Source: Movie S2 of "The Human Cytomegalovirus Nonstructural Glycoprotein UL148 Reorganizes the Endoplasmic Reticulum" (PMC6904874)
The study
The authors ask whether UL148, a viral glycoprotein resident in the endoplasmic reticulum (ER), affects the ER. They use infected cells and uninfected cells that make single viral proteins on demand. Rh159, a related ER glycoprotein from rhesus cytomegalovirus, serves as the comparator.

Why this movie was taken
It is the Rh159 half of a live imaging pair; the other movie shows UL148-GFP. The cells are uninfected human ARPE-19 epithelial cells (i159GFP), a sorted population in which doxycycline (100 ng/ml) switches on Rh159 fused to GFP at its predicted cytoplasmic tail. Green is Rh159-GFP, the only channel shown. One panel, 60x oil objective. The caption gives 2 to 19 h after doxycycline. The printed acquisition clock reads about 4 h 18 min in the first usable frame and 18 h 03 min in the last; whether its zero is doxycycline addition is not stated. The frame interval is not stated (about 5 min, judging from the clock and frame count). Scale bar 50 µm.

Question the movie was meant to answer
After induction, where in the cell is the Rh159-GFP signal, and does its distribution change over time?

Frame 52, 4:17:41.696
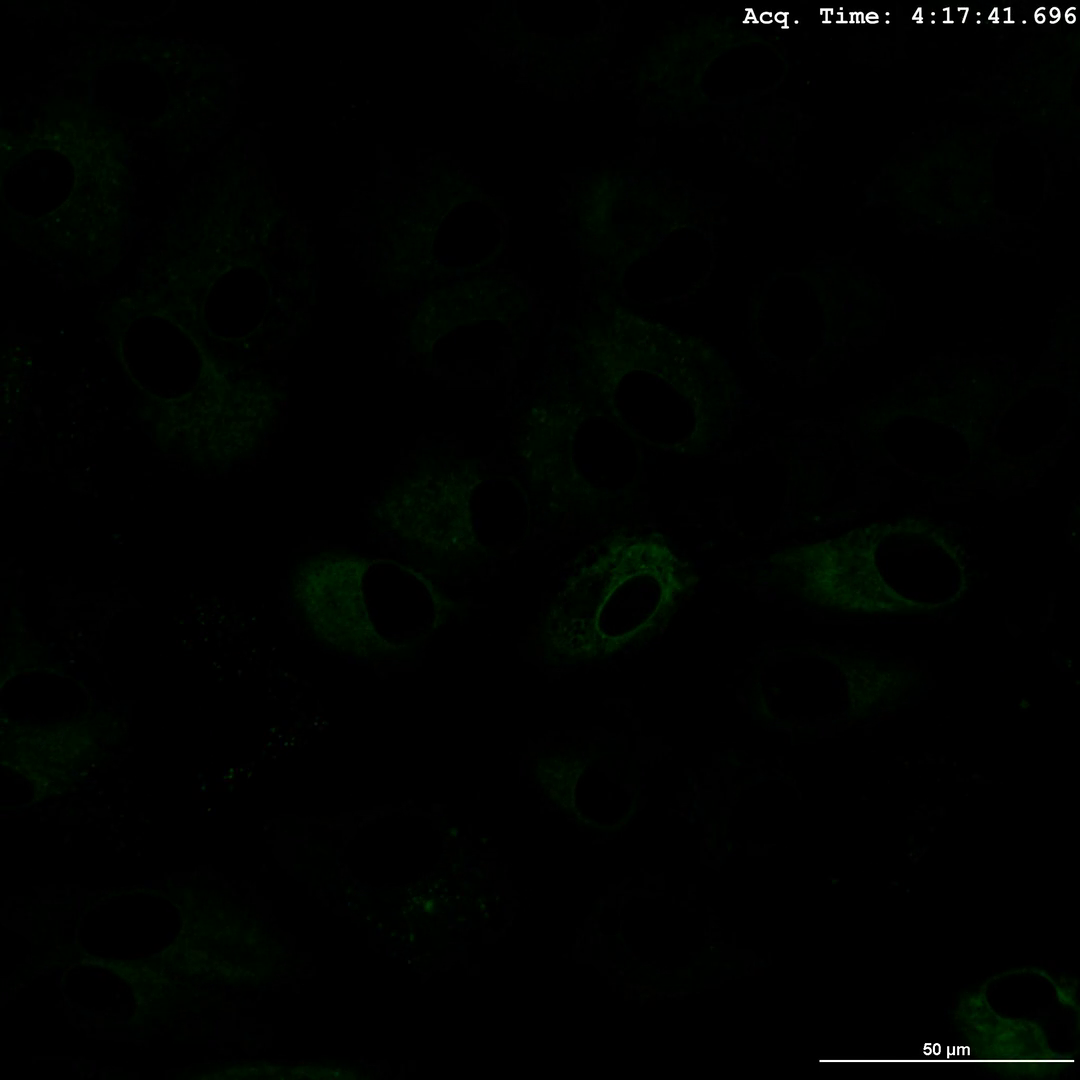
These ARPE-19 epithelial cells carry a doxycycline-inducible gene for Rh159-GFP, and most of those in view have begun making the protein at low levels. Rh159 is a type I-like glycoprotein known to reside in the endoplasmic reticulum (ER) (PMC5006984): ribosomes should insert it into the ER membrane as it is made, with the predicted tail and its GFP facing the cytosol. The ER is one continuous membrane system of nuclear envelope, sheets and tubules, so a resident protein that moves freely should spread through all of it, whereas one that self-associates or remodels the membrane could gather in patches. With no other viral proteins present, the movie tests which of these Rh159 does as it accumulates.

At this point the distribution fits ordinary ER. In the brightest central cell, Rh159-GFP outlines the nucleus as a thin rim and continues into a lacy perinuclear network, while the nuclear interior stays dark. Dimmer neighbours show a fine cytoplasmic haze, densest beside the nucleus, and no large accumulations. Expression differs widely between cells, probably because a sorted population varies in transgene integration and in the timing of induction. A few cells show only scattered puncta. Such puncta are already present when the clock reads 0:02, before any ER pattern can be seen, so they are most likely autofluorescent lysosomes or lipofuscin-like granules rather than Rh159-GFP deposits.

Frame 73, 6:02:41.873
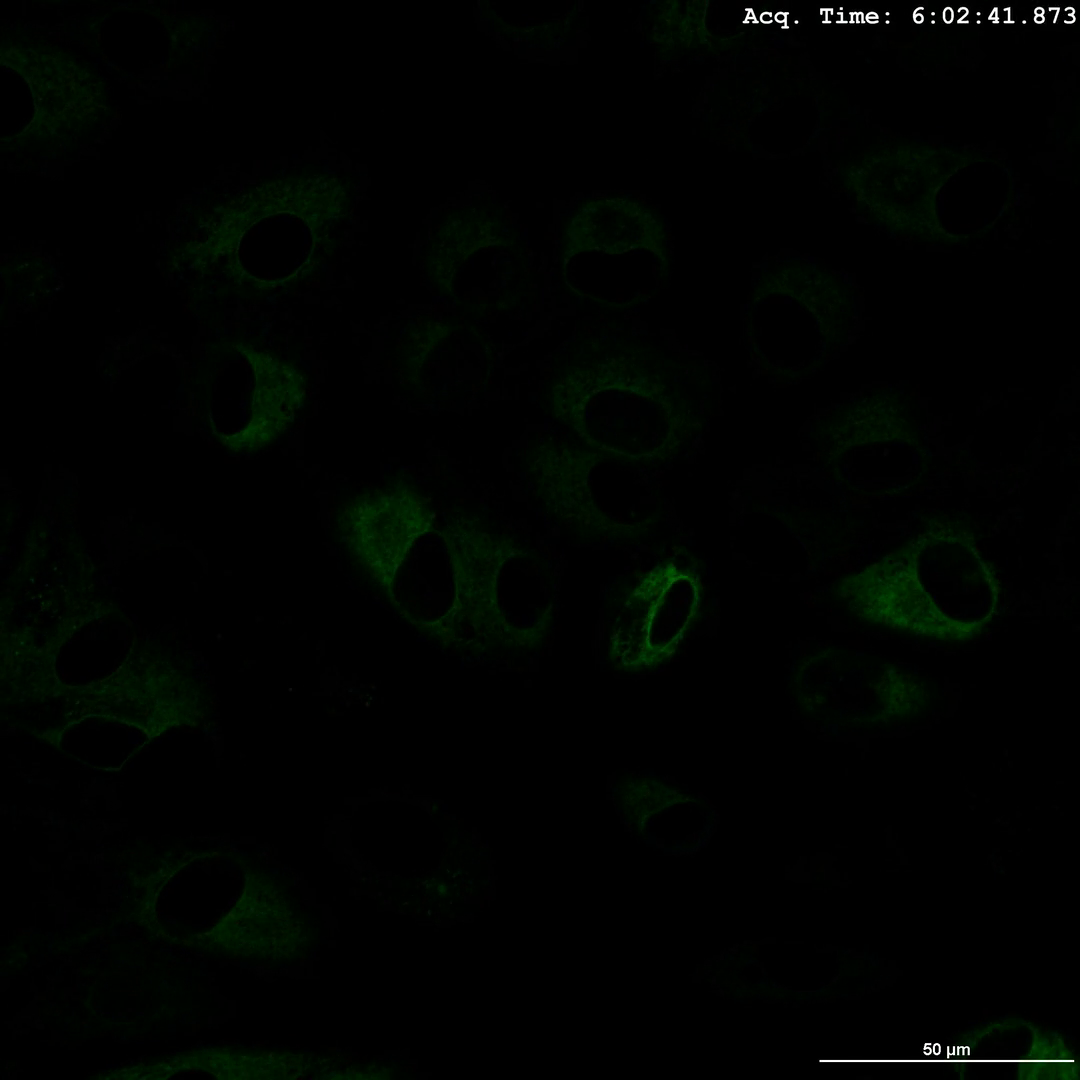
Rh159-GFP is accumulating without changing where it resides. Over 1 h 45 min the signal rises gradually in many cells, and nuclear rims that were barely traceable become distinct and continuous with a fine juxtanuclear haze. Doxycycline-driven synthesis is probably outpacing turnover, with new protein spreading through the connected ER rather than seeding patches. Nuclear interiors stay dark, and no large accumulations appear.

The brightest central cell narrows, and its lacy network draws into denser strands beside the nucleus. Because the whole cell changes shape, crowding of its ER into less space is a simpler explanation than Rh159 clustering, and it could account for some of the brightening. Neighbours also shift and reshape, so the single optical section samples different parts of them.

The scattered puncta, which were there before the ER signal, look weaker here while the ER signal grows. They are therefore unlikely to be growing Rh159 deposits. Their brightness has already come and gone with focus earlier in the recording, so the optical section explains the dimming at least as well as bleaching does.

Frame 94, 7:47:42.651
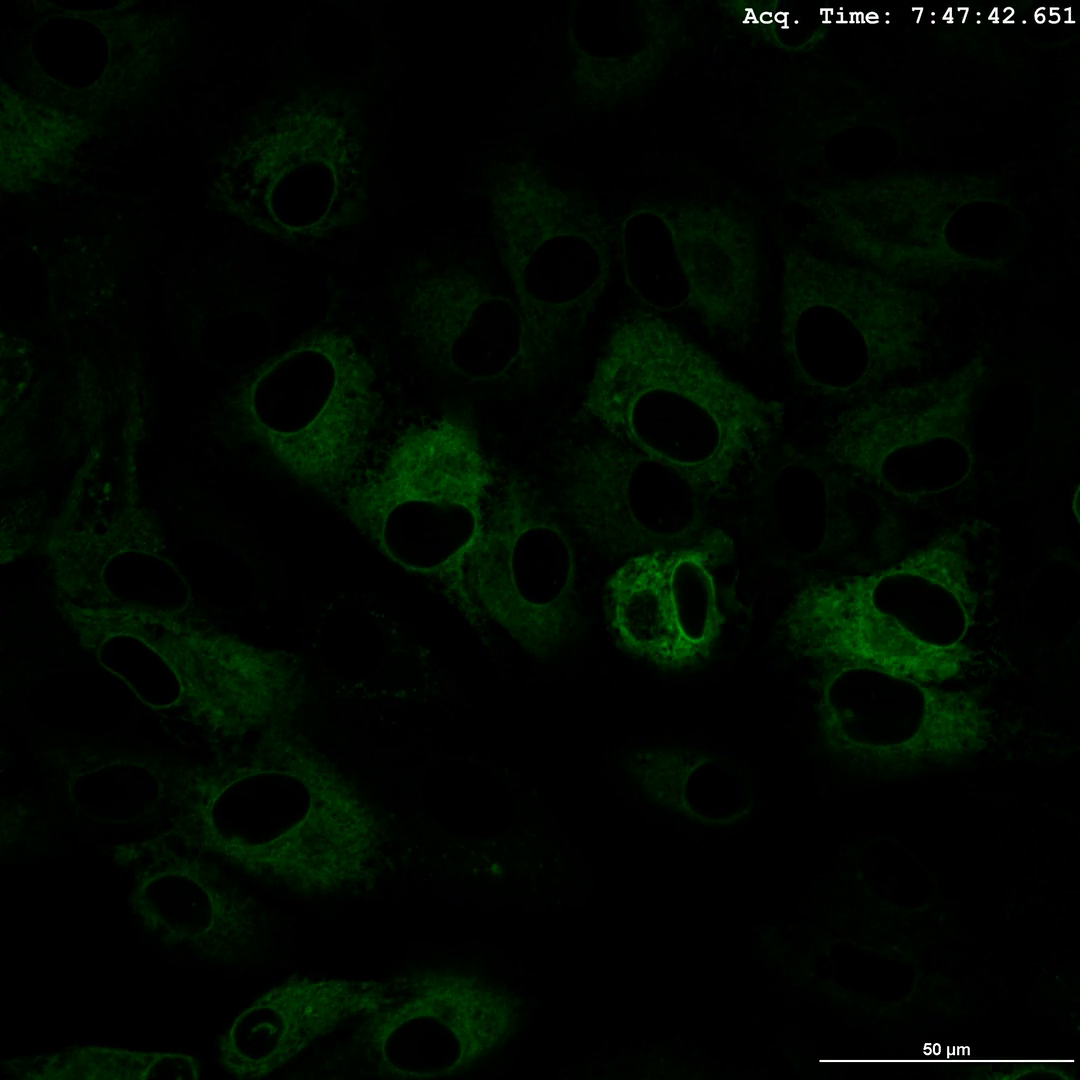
Rh159-GFP keeps accumulating, and a cell at the lower edge carries it through mitosis as part of the ER. At 6:32 this cell's nucleus has a smooth rim with one internal line, probably an envelope fold. By 6:37 the rim is gone, and the cell rounds up around an irregular dark area, presumably chromosomes and spindle, which exclude ER. It is furrowed by 7:12 and two daughters are apart by 7:17, about 40 min after rim loss. At 7:47 the daughter fully in view has a complete nuclear rim around a bright curved line, probably ER membrane enclosed as the envelope reformed rather than Rh159 in the nucleoplasm.

Elsewhere, cells that were faint at 6:02 show complete rims, and brighter ones resolve a fine meshwork reaching toward the cell edge. This fits synthesis exceeding turnover, with new protein spreading through connected membrane and no large deposits.

The brightest central cell widens again, and its dense strands open into a lacy network around a dim, round, weakly textured region beside the nucleus, supporting the view that its earlier density came from cell shape. ER is reduced there; it could be the Golgi–centrosome area or a vacuole, but neither is labelled. A neighbour to its left keeps a dense ER cap as it reorients, so that density probably reflects normal crowding.

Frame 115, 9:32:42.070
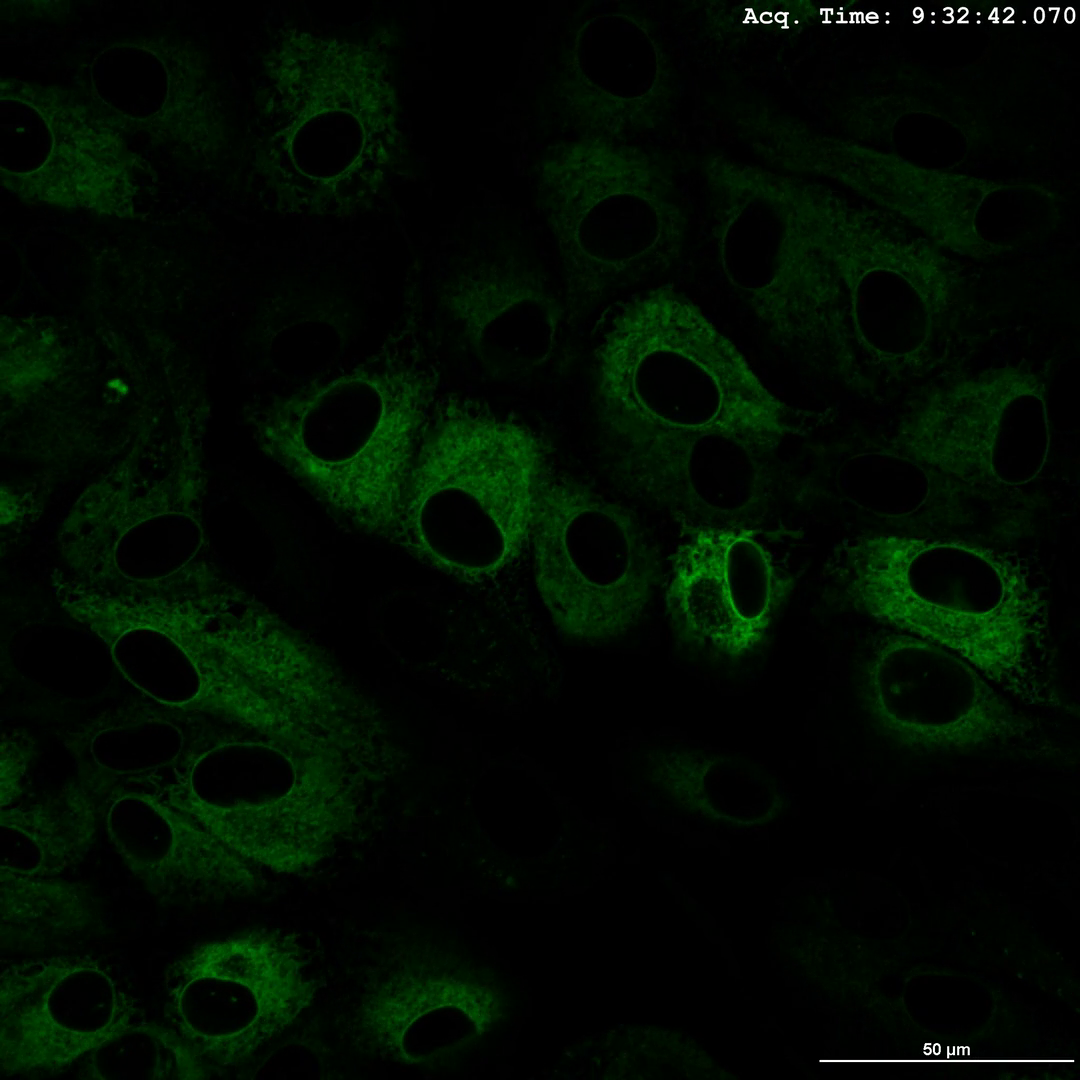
Rh159-GFP keeps building up in a continuous ER instead of moving into a new compartment. Across most of the population, cytoplasm and nuclear rims brighten together, as expected if new protein equilibrates through connected membrane. In the bright cell near the right edge, the nucleus loses its indentation and the network resolves into fine tubules at the margin, so Rh159 reaches peripheral ER without visibly collapsing it.

The brightest central cell keeps its round, dim area beside the nucleus throughout, while strands project from its upper edge. This persistence suggests a stable structure in which ER is reduced but not absent.

In the newly divided cell near the lower edge, the curved intranuclear line shortens and resolves by about 8:32 into two bright points that persist inside a smooth, intact rim. That sequence is what trapped membrane condensing after division would give, and it offers one origin for the tiny points in several other nuclei. One compact bright clump appears at about 9:17 in a dim area at the left, but a single isolated spot could be debris or a granule and is not evidence of general clustering.

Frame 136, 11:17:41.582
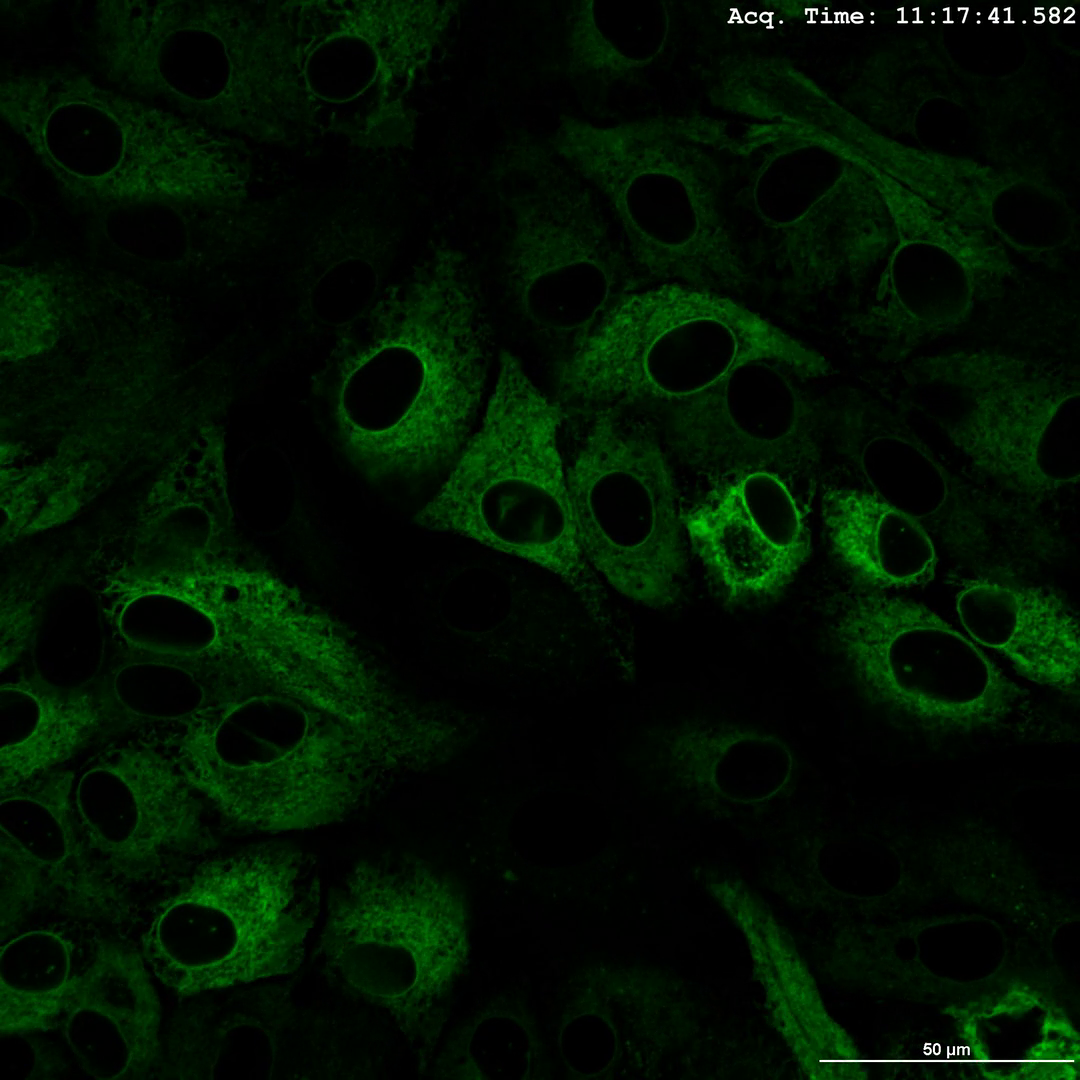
The bright cell near the right edge divides, and its Rh159-GFP goes through mitosis as an ER membrane protein. A line crosses its nucleus at 9:42, the rim buckles by 9:52 and is broken by 9:57, leaving an irregular dark area, presumably chromosomes and spindle, which exclude ER. The cell contracts, ER fills back across the dark area by 10:22, and two daughters are apart at 10:27, only 30 min after rim loss, with curled bright outlines around their chromatin. Each has a distinct nuclear rim by about 11:07. In other cells, envelope membrane proteins disperse into mitotic ER, and ER membrane then rewraps the chromosomes; Rh159-GFP fits that behaviour. Both daughters inherit a meshwork, so Rh159 at this level blocks neither division nor envelope reassembly here.

A bright cell at the lower right edge follows: lines appear in its nucleus, and its rim is lost by 11:02, leaving a dark area within coarse strands at 11:17.

Elsewhere, the signal still occupies rims and networks, with no general clustering. The central bright cell keeps its dim juxtanuclear area, now containing small points of unknown identity. New lines crossing two other nuclei, one in the centre and one at the left, are probably envelope folds. The isolated clump at the left has gone, which weakens any reading of it as a stable Rh159 deposit.

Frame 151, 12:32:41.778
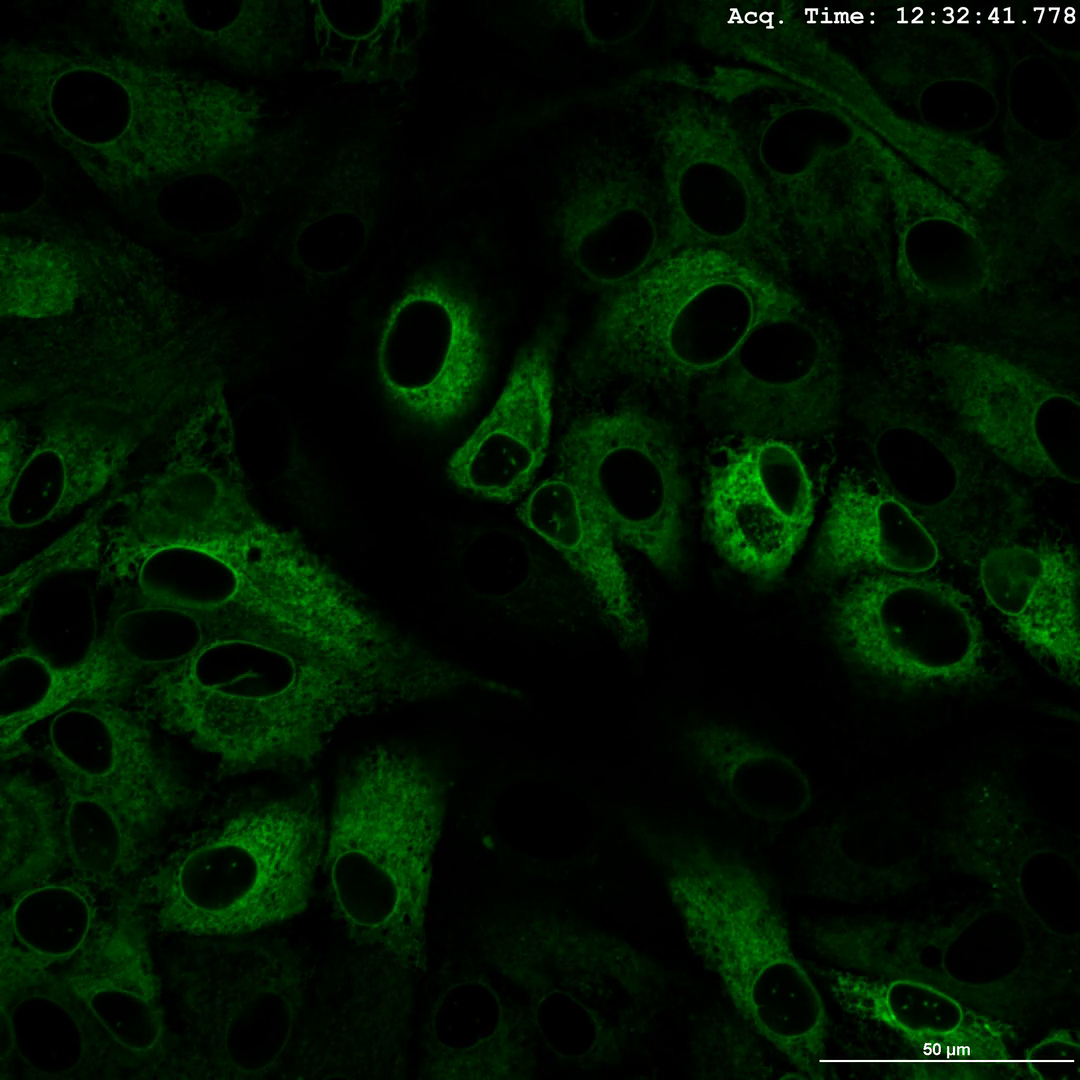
Two more cells divide, and their Rh159-GFP again follows the ER through mitosis. In the centre of the field, the lined nucleus indents at 11:22 and its rim is gone by 11:27, leaving an irregular dark area presumably occupied by chromosomes. The cell rounds up, leaving bright fragments along its retracting tail, probably ER caught in a thinning process. Two daughters are apparent at 11:57, 30 min after rim loss, and by 12:32 both have nuclear rims and are spreading. The lines at 11:17 were therefore probably envelope folding just before breakdown; inward envelope deformations are known to grow in late G2 and prophase (PMC10338514). The other lined nucleus, at the left, did not divide; its line fades and returns branched.

The cell at the lower right edge, whose rim was lost by 11:02, becomes two daughters at 11:37. Its daughter nucleus first encloses bright branching strands, which shrink to separate points by about 12:07 inside an intact rim. The central daughters hold similar lines and points. Membrane trapped as the envelope resealed is the likeliest source, and it could explain points in other nuclei.

The cell left of the central pair contracts around an intact nucleus, which concentrates its ER. Elsewhere, rims and meshwork persist without general clustering.

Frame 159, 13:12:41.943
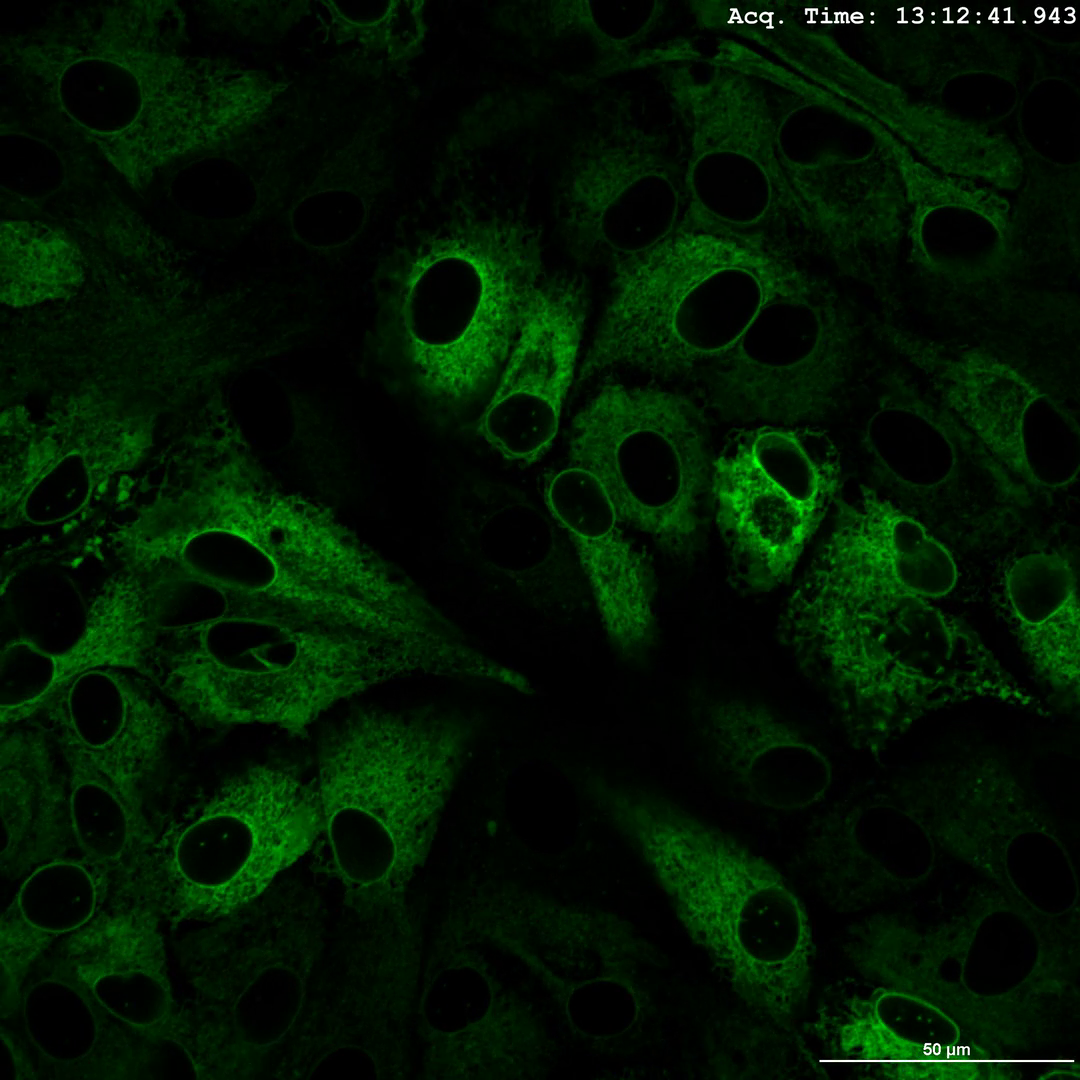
Rh159-GFP stays on the ER while cells reshape. The main event is abrupt: the lower cell of the bright pair at the right keeps a smooth nuclear rim to 13:07, but at 13:12 it shows only a broken, shallow outline within a broad meshwork with a ragged, fragmented edge. This resembles envelope breakdown in the cells that divided earlier, but the optical section may instead have dropped toward the cell's base, since the contracted cell left of the central pair also shows more peripheral meshwork. One frame cannot decide.

The newly divided central daughters separate, and the lower one's intranuclear lines shrink to faint points, consistent with trapped membrane condensing, clearing or leaving the plane. In the lined nucleus at the left, the branched line changes shape between frames inside an intact rim, so it is a mobile envelope fold rather than breakdown. Folds preceded breakdown in the central cell, so this cell may also be approaching mitosis.

Bright clumps appear from about 12:47 along a cell margin near the left edge, probably ER in a retracting process, though vesicles or local Rh159 clustering remain possible. Elsewhere the network remains fine.

